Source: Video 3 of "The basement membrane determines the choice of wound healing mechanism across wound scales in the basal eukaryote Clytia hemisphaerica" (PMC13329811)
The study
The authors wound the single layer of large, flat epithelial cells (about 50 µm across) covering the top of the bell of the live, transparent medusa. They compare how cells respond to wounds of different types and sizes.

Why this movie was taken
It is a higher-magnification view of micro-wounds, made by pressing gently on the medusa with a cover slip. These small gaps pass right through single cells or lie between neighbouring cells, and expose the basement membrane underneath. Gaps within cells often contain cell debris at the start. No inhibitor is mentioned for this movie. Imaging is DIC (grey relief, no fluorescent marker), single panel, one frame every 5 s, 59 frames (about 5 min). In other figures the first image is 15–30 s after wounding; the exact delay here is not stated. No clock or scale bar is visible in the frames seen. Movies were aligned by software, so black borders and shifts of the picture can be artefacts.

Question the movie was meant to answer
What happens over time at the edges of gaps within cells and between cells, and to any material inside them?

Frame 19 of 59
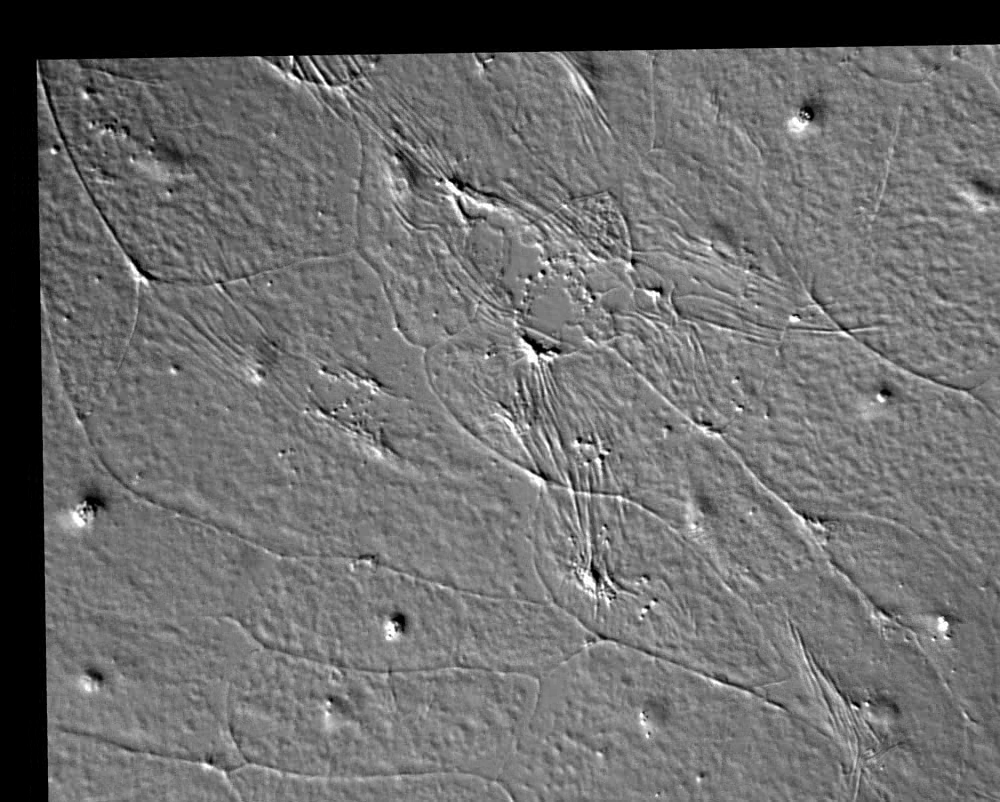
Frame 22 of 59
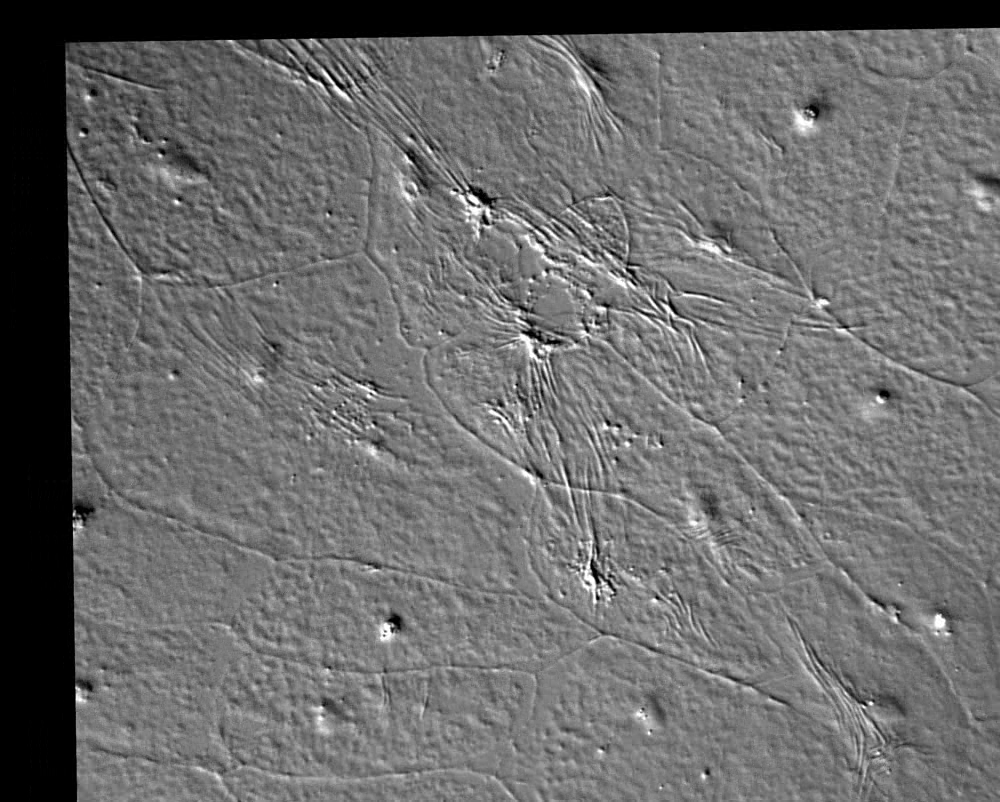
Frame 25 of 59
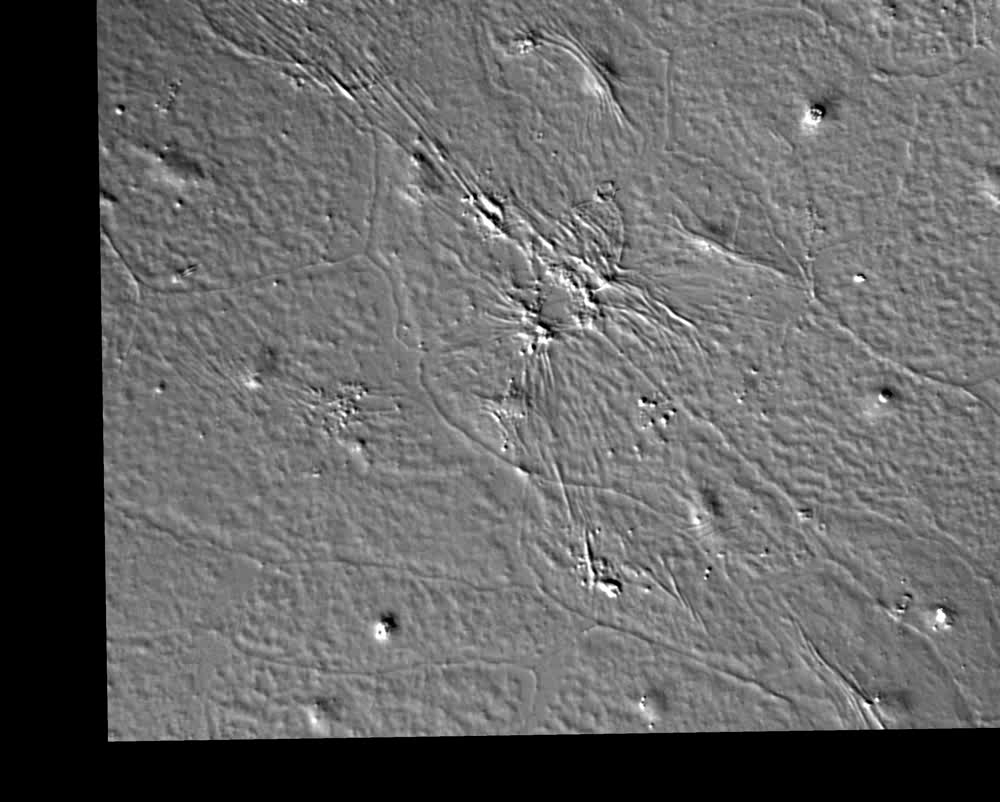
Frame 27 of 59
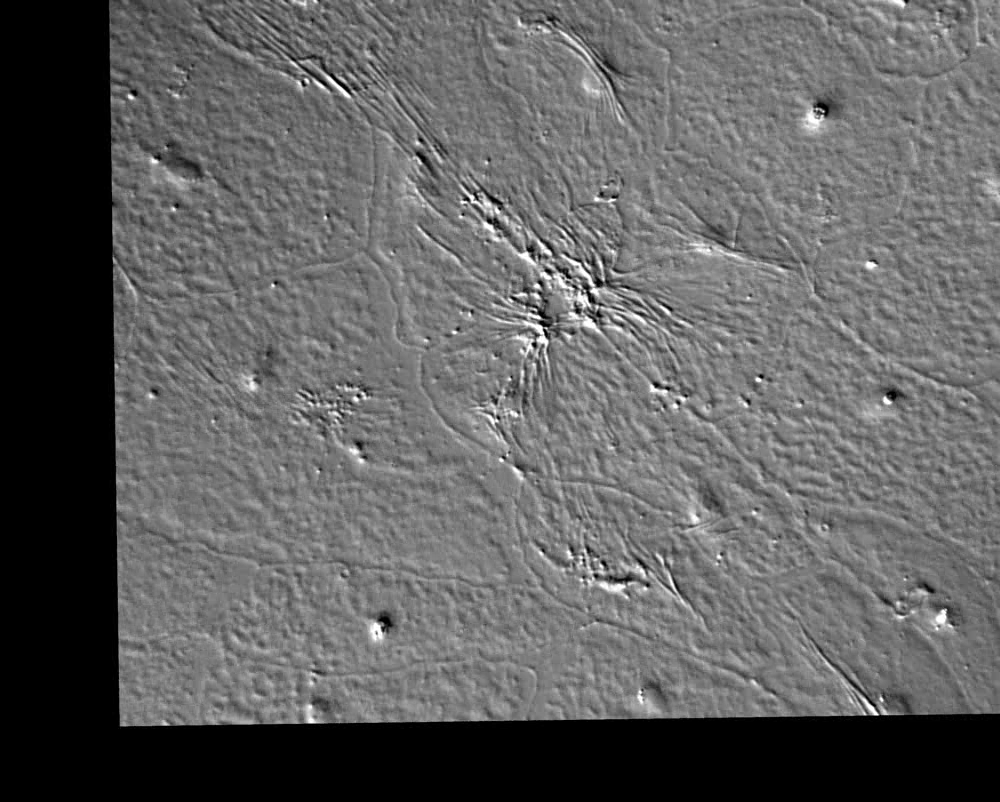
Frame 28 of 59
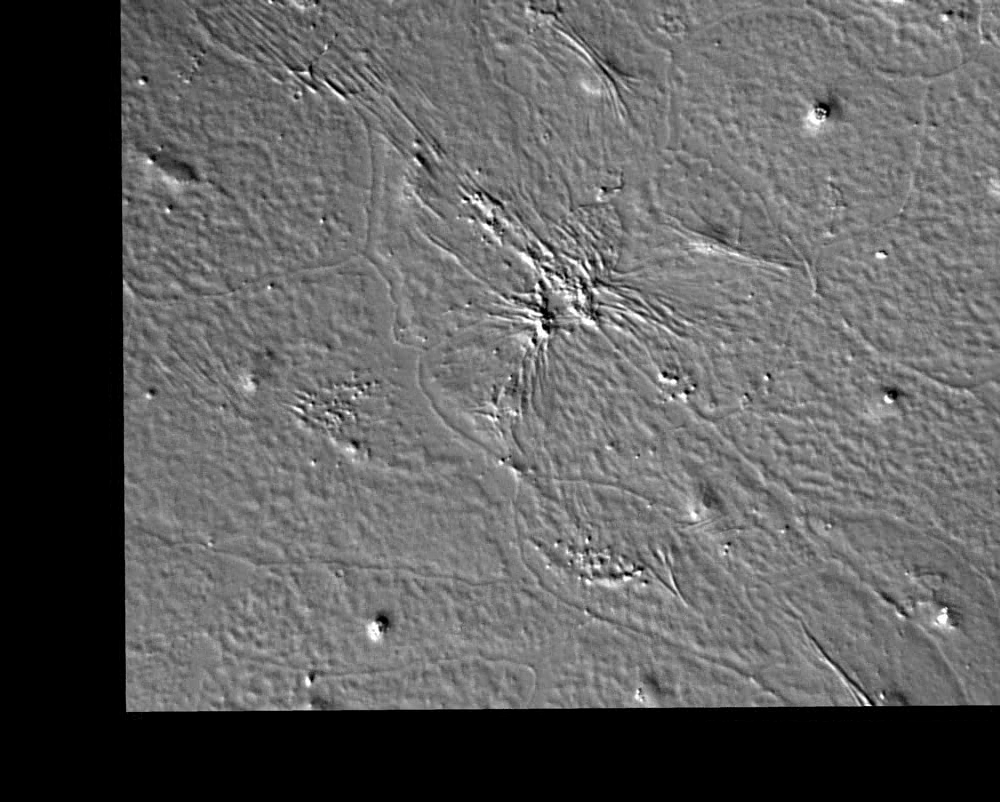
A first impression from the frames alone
A small closed loop of border-like lines shrinks to a ring, then a dot, and disappears. In frames 15-22 thin lines resembling cell borders enclose a small polygonal patch just behind the advanced upper margin. By frame 24 the loop is clearly smaller, in frames 28-35 it is a tiny ring with granular edges, in frames 37-38 a compact spot, and by about frames 39-40 it is hard to find. It stays with the tissue. My notes only mentioned a granule ring tightening late and did not connect it to the earlier loop. The small size argues against a normal whole cell. It may be a cell fragment cut off by tearing and then constricted, extruded or absorbed by neighbours, or a patch trapped between lamellipodia that met around it. This would be a third repair task besides closing gaps within and between cells, and would qualify my summary's statement that no cell loss was visible.

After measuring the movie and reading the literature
Loop and vanishing ring are two different things
In one healing wound in jellyfish skin, a small loop of cell borders does not shrink away: it narrows and widens again, while a separate ring-shaped blob of unknown nature appears beside it and disappears.

First, what could not be tested: no depth, membrane label or nuclear dye exists for this movie, the blebbistatin movie was not opened, and the vertex marking was not repeated blind. Causes below are therefore inferred.

The first reader thought a small loop of cell borders beside the central wound shrank to a ring, then a dot, and vanished. At full resolution these are two objects. The loop is present from frame 1. Its top and right sides are cell borders meeting at a vertex; the right one continues into the gap between two lamellipodia. The third side is folds. It is best read as a cell corner, not an isolated fragment.

In 14 of 14 frames from 25 to 38 the ring and the loop's borders are seen side by side, though the borders are faint from about 30. This meets the reader's own refutation test. The loop's marked area falls from 3551 px2 at frame 1 to 1300 at frame 24 and returns to 2698 at frame 59, incompletely and with dips, such as 2162 at frame 54. Faint relief around frames 28-38 may explain why it seemed lost at low resolution. Contraction of the adjacent wound is the likely cause, but tilt or buckling was not excluded.

The ring seems to emerge outside the top vertex at about frame 23. Contrast alone separates it from a control box only from about frame 25, since the control was equally high at frame 23. It appears larger until about frame 33 and rounder by 38, but its measured size is noisy (117-599 px2). It leaves the vertex between frames 38 and 39. Faint blobs then run up and to the right, as one tracked debris clump did; the sudden loss of area and uneven steps mean they may not be the ring. A squeezed-out bleb is my leading reading at about 50%; stuck debris, a tiny closing gap or a fold remain possible.

In five other movies, sampled, no border loop vanished in wounded tissue (0 of 5). S13 shows one dead cell shrinking from outline to blob, so such an event is recognisable; a small S4 cell persists; S2 shows extruded clumps; S5 shows no wound contraction in sampled frames; S1 shows nothing similar. The area change was not measured in these.

The paper already reports contraction, relaxation and extrusion, and the 2017 Clytia paper traced cell-shape change and relaxation. Neither cell loss nor a third repair task is shown here. What remains is one unidentified blob at one vertex.

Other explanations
(a) Loop and ring are one constricted cell fragment: below 3%; refuted by coexistence in 14 of 14 frames and by the loop's borders at frame 59.
(b) Loop is only crossing folds: about 5%; two sides are borders visible before the folds and after they fade, but the third side is folds.
(c) Ring is passing debris that stuck for about 75 s and moved on: about 25%. Debris travels here; against it, the ring seems to grow from the bright vertex at frames 23-25.
(d) Ring is a small gap at the vertex closing: about 15%. It shrinks late, but first looks larger and no smooth basement-membrane patch is seen.
(e) Ring is a local fold or pucker that relaxes: about 8%. Folds are abundant, but a closed ring would be unusual.
(f) Alignment, focus or splice artefact: about 2%. Tissue marks track at correlations 0.68-0.98, no repeated frames; larger frame differences at 25, 29, 38, 39, 42, 55 mostly fit border shifts, but one (38-39) falls near the ring's loss.

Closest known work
PMC13329811 (opened) is nearest: same movie, with contraction, relaxation and extrusion from the wound site. It does not describe a blob at a vertex beside the wound, nor measure a cell corner's area.
PMC5735930 (opened at matching passages): Clytia marginal cells change shape dramatically during contraction and then relax, with traced perimeters; larger wounds, slower.
What is left as new: nothing established; at most one unidentified blob at one vertex. Search hits on tricellular junctions and purse-string mechanics were not opened.

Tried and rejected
One object for loop and ring: rejected by coexistence. Ring template tracking: only frames 32-38, correlations 0.42-0.75, because it changes shape. Thresholded ring area: fragments, so trend only. Ring contrast: does not separate onset from the control box at frames 19-24. Continuity of the ring after frame 38: not established. Repeated-frame check: none found. Three tissue marks as controls: stay within about 14 px over frames 30-46. Comparable loop in S1, S2, S4, S5, S13: none in sampled frames apart from whole dead-cell shrinkage in S13; the S4 cell is partly cut by the image border in some frames.

